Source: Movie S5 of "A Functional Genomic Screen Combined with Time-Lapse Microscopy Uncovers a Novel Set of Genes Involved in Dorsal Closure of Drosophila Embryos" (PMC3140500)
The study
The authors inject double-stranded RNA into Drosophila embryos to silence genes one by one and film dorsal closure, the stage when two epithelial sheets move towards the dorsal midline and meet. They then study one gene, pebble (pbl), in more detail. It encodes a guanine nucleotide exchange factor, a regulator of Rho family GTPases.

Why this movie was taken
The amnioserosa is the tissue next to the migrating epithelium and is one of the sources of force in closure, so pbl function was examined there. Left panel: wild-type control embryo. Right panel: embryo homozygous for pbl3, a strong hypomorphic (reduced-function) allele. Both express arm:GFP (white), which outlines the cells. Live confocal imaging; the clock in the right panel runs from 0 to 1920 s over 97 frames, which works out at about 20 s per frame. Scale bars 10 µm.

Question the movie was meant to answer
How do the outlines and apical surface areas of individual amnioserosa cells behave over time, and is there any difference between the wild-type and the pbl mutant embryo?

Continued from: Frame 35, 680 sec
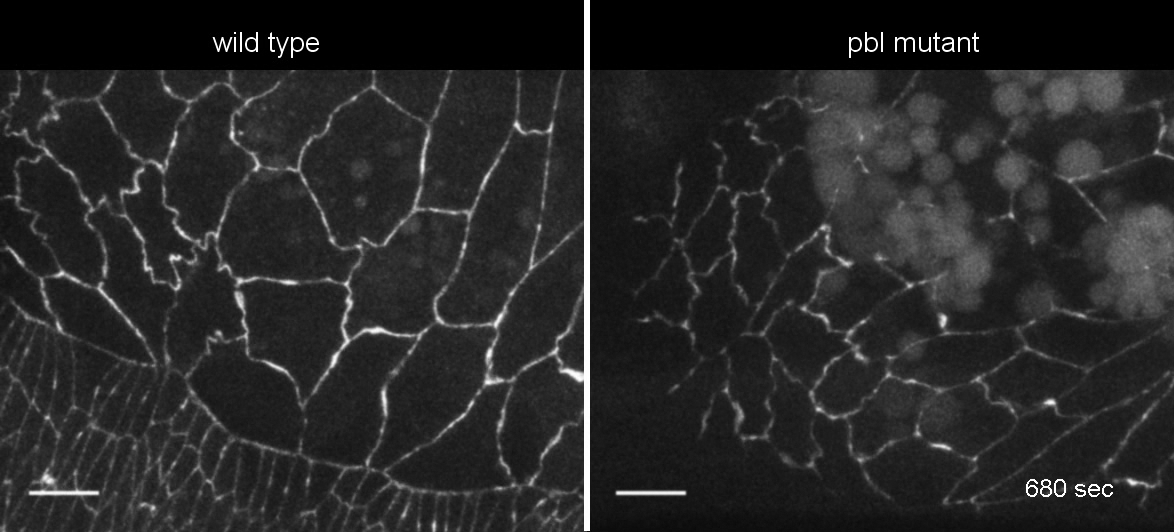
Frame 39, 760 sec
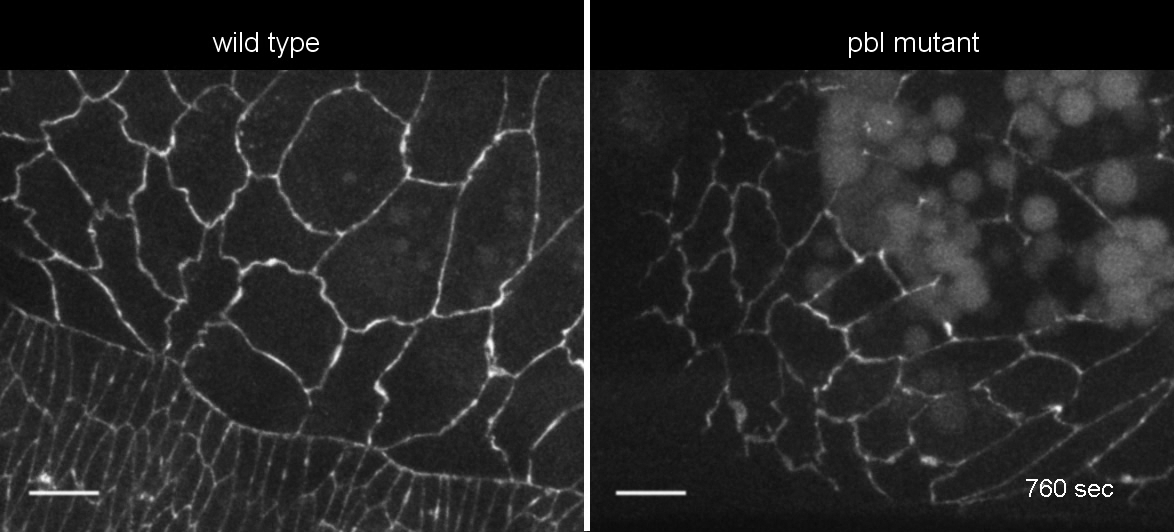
Contraction now concentrates in the large wild-type cell dorsal to the polygonal one. Its apex loses nearly half its area by 740 s, becoming a narrow strip, as its shared wall with the polygonal cell moves dorsally and buckles. The polygonal cell lengthens by 720 s, its side walls pulled straight, then rounds out toward the necked cell. That cell had reopened by 720 s but narrows again by 760 s, with folded sides. The wrinkled cell beside it relaxes and lengthens; its dorsal neighbour crumples by 720 s, then partly re-expands. Actomyosin in the shrinking cell probably draws neighbours into its space. The thickened patch on the buckled wall persists, so compacted junction may outlast single pulses.

The epidermal edge advances another 2-3 µm along most of its length while more dorsal landmarks shift less consistently, arguing against whole-field drift, though it may still slip.

In the mutant, the ventral cell of the central pair contracts by about a quarter between 720 and 760 s as its partner widens slightly. A folded wall beside the yolk straightens after 720 s and the cell beneath rounds, showing that local reshaping can be quick. The end cells stay scalloped.

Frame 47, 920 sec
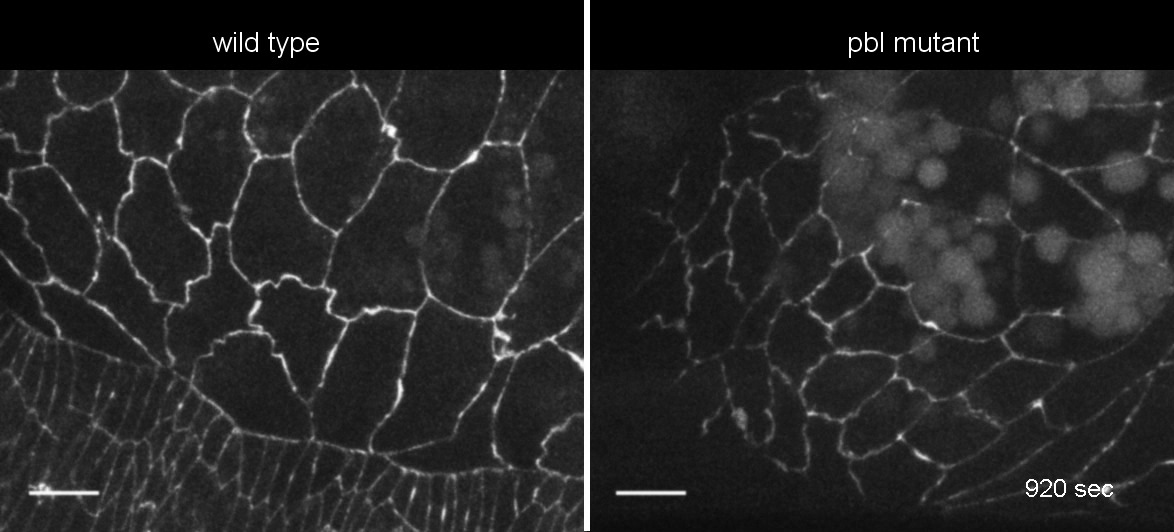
Contraction spreads to the large rounded wild-type dorsal cell. Its outline is still smooth at 780 s, folds into lobes as the apex halves in area by 840 s, and is drawn smooth again by 900 s. The outline thus completes a cycle, but by 920 s only about three-quarters of the original area has returned. The tall cell two places along also crumples by 820 s and recovers slightly earlier. The polygonal cell expands while the rounded cell is contracted, then shrinks and buckles by 900-920 s as the cell squeezed dorsal to it regains area. That strip-like narrowing was therefore a pulse, not lasting constriction. Local actomyosin contraction probably stretches attached, relaxed neighbours. A compact bright patch remains on the rounded cell's far dorsal wall after the cell re-expands, so some folded junction seems to unfold late.

The epidermal edge slips ventrally by about 1-2 µm beneath the polygonal cell by 840 s, then regains most of this by 920 s.

In the mutant, the more dorsal cell of the central-ventral pair completes a cycle like those in the wild type: it narrows from about 94 µm² at 780 s to 70 at 840 s and rounds out to 101 at 920 s, its folded wall straightening. Its partner widens first and is then squeezed, smallest at 880 s. The end cells stay scalloped.

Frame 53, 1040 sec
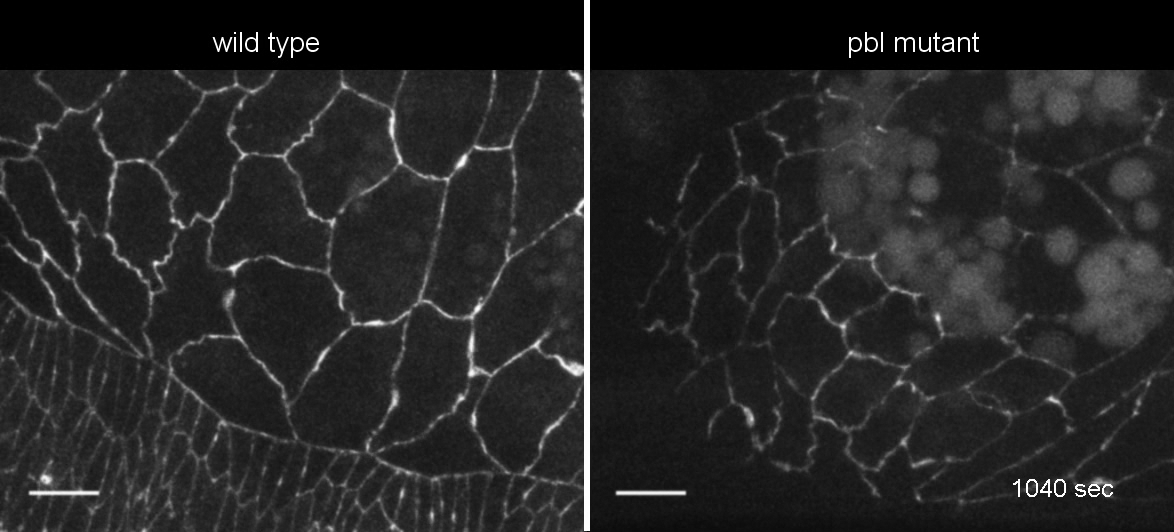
The contracted wild-type polygonal cell relaxes quickly. Its buckled dorsal and ventral-lateral walls are drawn smooth by 960 s, and its apex then stays broad. The wrinkled cell on the other side of the necked cell does the reverse, crumpling to a narrow strip by 960 s and rounding out by 1000 s while its ventral walls stay folded. Actomyosin is probably contracting in one apex as it relaxes in others. The dorsal cell beyond the polygonal one swells ventrally, its kinked wall becoming an arch. Nearby, a bright, looped junction unfolds to a nearly straight line by about 1020 s, so even compact folds are recoverable slack that can outlast several pulses.

At one end, wild-type cells bordering the epidermis narrow and wrinkle, and the edge beneath them moves dorsally about 1-2 µm; elsewhere it barely advances.

In the mutant, the more dorsal cell of the central-ventral pair shrinks by a third by 980 s and recovers by 1040 s, while its partner swells and then contracts sharply between 980 and 1020 s: opposite halves of one exchange. Central cells beside the scalloped group broaden and round, mainly after 980 s, while end-cell walls partly straighten or form new lobes, and one end cell narrows by about a fifth. My description of that end as unchanging was too strong.

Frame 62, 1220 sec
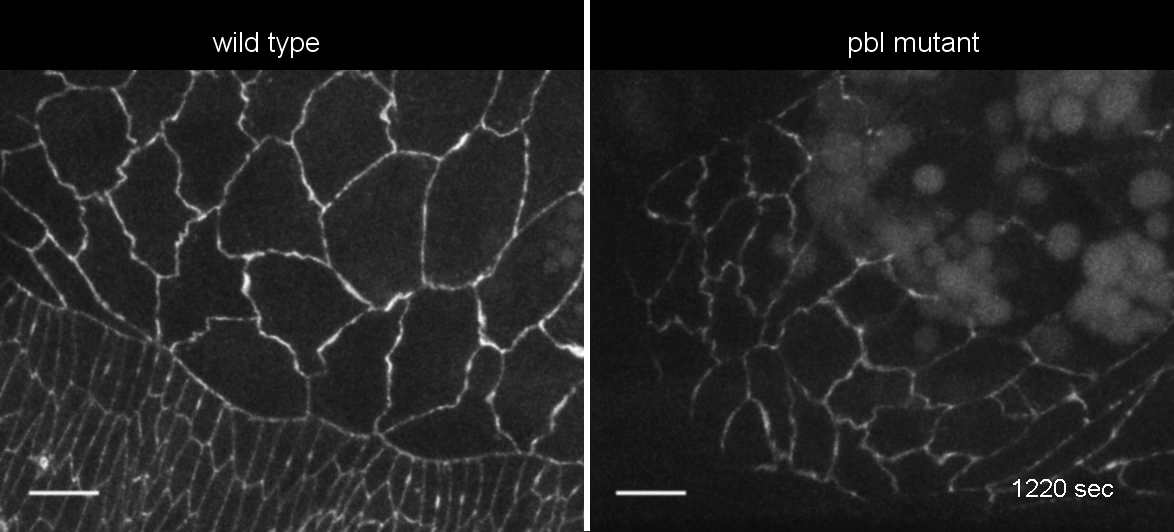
The wild-type polygonal cell completes another pulse in about two minutes: its dorsal walls crumple as the apex shrinks by 1100 s, then are drawn into a smooth arch by 1160-1200 s. Contraction probably moves to its neighbours. The rounded cell between it and the tall cell, a different one from the dorsal cell that pulsed by 900 s, narrows ventrally by 1120 s and regains part of its area by 1180 s, as the tall cell swells and subsides. The epidermis-bordering cell beneath the polygonal one stays domed until 1160 s, then flattens as its dorsal wall buckles into steps. The cell beside it also narrows after 1140 s. A short wall between that cell and the rounded one remains compactly folded after the rounded cell recovers, again suggesting that stored junction unfolds late.

The epidermal edge lies about 2-3 µm farther dorsally, but epidermal and amnioserosa landmarks shift similarly, so whole-field drift could explain this.

In the mutant, the ventral cell of the central pair widens until 1120-1140 s, then loses about a third of its area by 1220 s and its walls crumple. Its partner contracts by 1180-1200 s and is already recovering. One scalloped end cell also widens to about 115 µm² at 1120 s and narrows to about 91 by 1200 s, so folded outlines do not mean a static apex.

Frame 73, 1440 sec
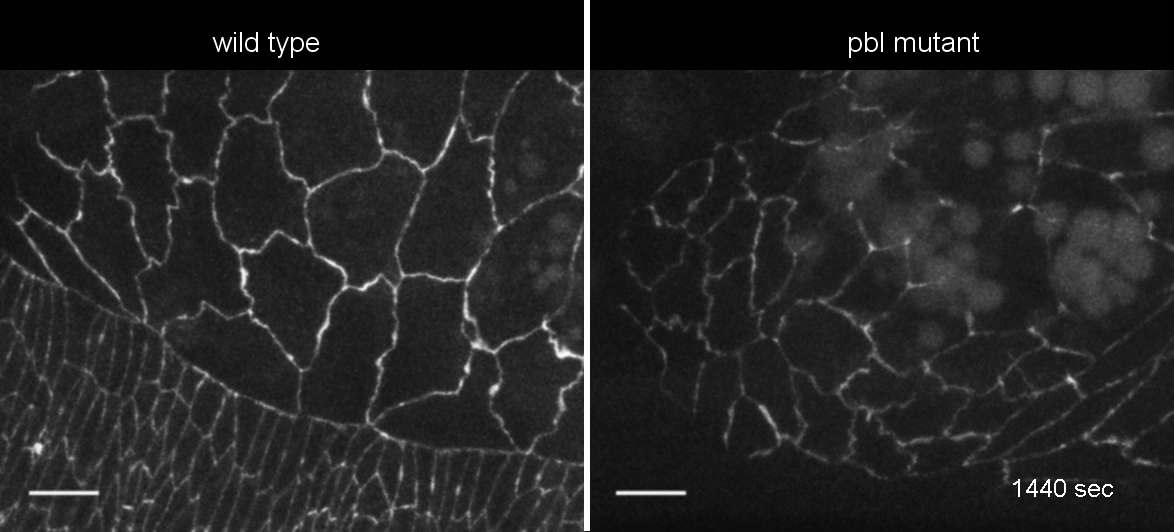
The wild-type polygonal cell passes through a further pulse. Its ventral-lateral walls are drawn straight by 1300 s, it narrows moderately at 1340-1360 s, is large and smooth again at 1400 s, and by 1440 s contracts once more as its dorsal walls fold into peaks. The rounded cell beside it narrows by about 1280-1300 s, swells until 1400 s and then shrinks, while its tall neighbour's far wall turns wavy. Their shared wall fades around 1300-1320 s as yolk rises into view, then returns, so it probably left the focal plane. The compact fold beneath the rounded cell is almost straight by 1400 s and wavy again by 1440 s, supporting slack that is reused by later pulses, probably as actomyosin tension changes.

The epidermal edge and a spot within the epidermis creep about 2 µm dorsally, while several amnioserosa vertices at the other end do not, so uniform drift is unlikely here.

In the mutant, the ventral cell of the central pair recovers by 1300 s, regaining the area it had before shrinking, and then slowly narrows. Its partner widens until 1260 s and is small and folded by 1440 s. A scalloped end cell narrows by about a third between 1320 and 1440 s. The round central cell beside the pair barely changes, and dorsal outlines again come and go over yolk.

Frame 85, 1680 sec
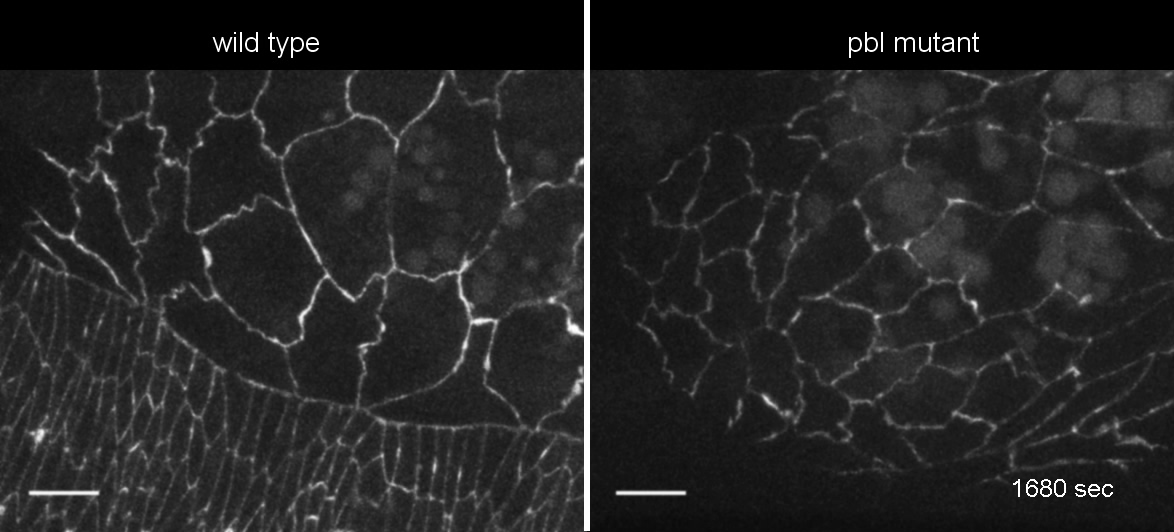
The wild-type polygonal cell pulses again and then expands. It is broad at 1480 s though its dorsal walls are still kinked, narrows slightly at 1520 s, widens at 1560 s, crumples to its smallest apex at 1600 s, and its walls are drawn smooth as it becomes large at 1640-1680 s. The epidermis-bordering cell beside it broadens under a smooth arch by 1640 s, then narrows as its dorsal and lateral walls fold. The rounded dorsal cell, indented at 1480 s, regains area and stretches ventrally, while the necked cell narrows and widens more than once. Actomyosin is probably still cycling, partly out of step, in coupled apices. A bright patch remains on the polygonal cell's lateral wall after expansion, so some compacted junction is not yet drawn out.

The epidermal edge moves about 2-3 µm dorsally, somewhat more than a spot within the epidermis, so drift explains only part.

Mutant apices cycle too. The ventral cell of the central pair swells to about 111 µm² at 1520 s, shrinks to 72 at 1560-1600 s and widens again by 1640 s, while its partner does the opposite, widest at 1600 s and narrow by 1640 s. Dorsal end-cell walls lengthen more slowly. Outlines appearing over yolk probably reflect focus, not new junctions.

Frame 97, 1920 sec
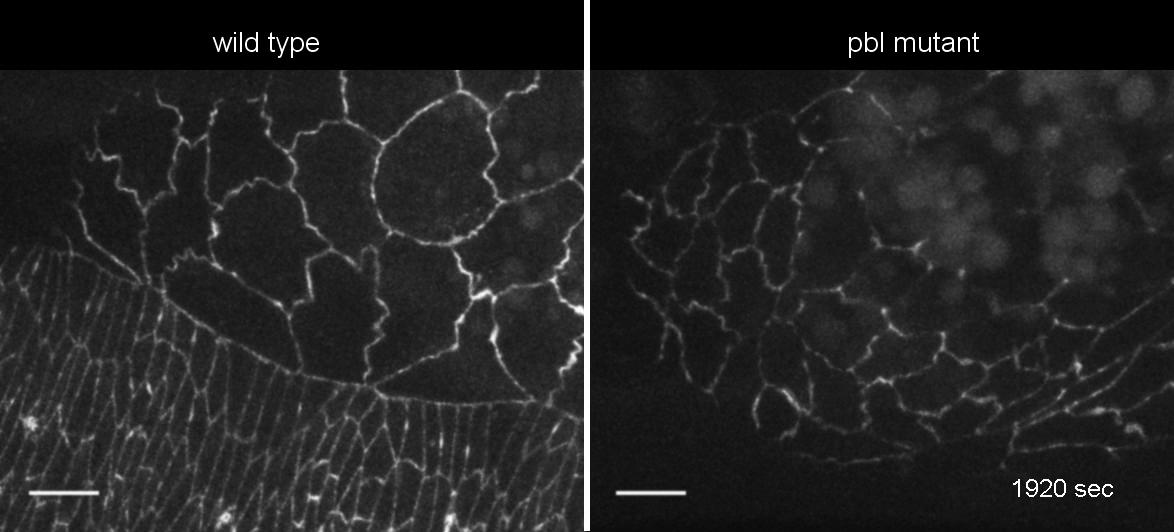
Wild-type apices are still trading area at the end of the movie. The rounded dorsal cell shrinks and its walls buckle by 1720 s. It broadens again by 1760-1800 s, then narrows by 1880-1920 s as its tall neighbour, itself narrowed around 1760-1800 s, swells until almost circular. Their shared wall bows smoothly into the narrowing cell, as expected if actomyosin relaxes in one apex and contracts in the other. Ventrally, the domed epidermis-bordering cell crumples by 1800 s, partly smooths at 1840 s and crumples again by 1880 s. The bright patch on the polygonal cell's lateral wall becomes smaller, so compacted junction can be drawn out late.

The epidermal edge moves about 4 µm dorsally and an epidermal spot about 2 µm, while far-dorsal vertices barely shift, favouring real advance over uniform drift.

The mutant central-ventral pair also goes on changing area, the ventral cell shrinking by about a third between 1700 and 1840 s and then widening as its partner subsides. A small ventral end cell rounds, and most end cells stay scalloped. Dorsal outlines vanish over yolk, probably through focus. Reduced Pebble thus leaves apical pulsing running to the end in the cells that can be followed; any Rho1 role for Pebble here is not shown.

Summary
The amnioserosa is a sheet of large, flat cells whose apices are joined by Armadillo-containing junctions, so area lost by one cell must be taken up by others or by the epidermis. In the wild type, individual apices shrink and recover, often in about 100-160 s (for example 120-240, 580-680 and 1300-1400 s). Some neighbours trade area, others contract together (640-680 s); over the whole movie neighbouring pairs show no fixed phase. Junctions buckle as an apex shrinks and are drawn smooth as it widens, probably by cortical actomyosin, which is unlabelled here. Most early shrinkage is reversible, though one dorsal cell that halved its area by 840 s had regained only about three-quarters of it by 920 s.

The wild-type epidermal edge is repeatedly drawn dorsally by 2-4 µm and let back (up by about 200 s, back by 260-300 s; up at 380-500 s, partly back by 580 s). It ends roughly 15 µm from its starting position, mostly moving after 1040 s; part of this may be drift of the embryo. In the mutant, the sheet stays joined, many end cells keep scalloped outlines, and clearly followed central-ventral cells shrink and recover repeatedly (for example 380-480, 480-600, 780-920 and 940-1040 s).

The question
Both embryos pulse. Tracked wild-type areas fluctuate around their slow trends with a standard deviation of about 6-12% (11 cells), and followed mutant cells by about 5-11% (10 cells); typical swings are about a quarter of the cell's area in both, with similar cycle times. One adjoining mutant pair does this largely out of step, one cell at about 63 µm² while the other is at 127 µm² (540 s), reversed by 580 s. Absolute swings are smaller in the mutant (roughly 20 against 50 µm²) because the cells followed are about half as large. The movie therefore gives no evidence that reduced Pebble abolishes or clearly weakens apical pulsing. In other work, a different RhoGEF, DRhoGEF2, is needed for amnioserosa pulsations (PMC3174941), which could explain why Pebble is dispensable; that is an inference. There is one embryo per genotype; yolk and focus hide many mutant outlines, stage or region may differ, and pbl3 retains some function, so a modest or regional difference is not excluded. Rho1 activity is not reported.

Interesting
1. Wild-type junctions keep bright, compact folds after the cell re-expands, and some unfold only later (about 900-1020 and 1240-1400 s). They may store junction between pulses. I am fairly sure of the persistence, less of the storage. Three-dimensional imaging with a membrane marker and β-catenin photobleaching would separate folding from tilt or turnover.

2. The wild-type epidermal edge rose beneath contracting cells (60-200 and 380-440 s), then slipped as cells there re-expanded (220-260 and 500-580 s). Single pulses may pull locally without immediately securing the gain. Confidence is moderate because of drift. Tracking edge position against areas, with an epidermal reference and local laser cuts, would test this.

3. Mutant end cells stay scalloped, and two of the three followed fluctuate less than most cells, yet the third narrows and recovers by about a third (1320-1500 s), so persistent folds do not mean a static apex. They may reflect excess junction or low tension: when junction removal by endocytosis is blocked, amnioserosa junctions become ruffled (PMC6291457). Elsewhere, ventral mutant outlines become long and closely spaced by 1920 s and may belong to stretched cells at the epidermal margin. Confidence is low. Laser ablation, cell-fate markers and amnioserosa-specific pbl rescue would separate local effects from failed epidermal cytokinesis.

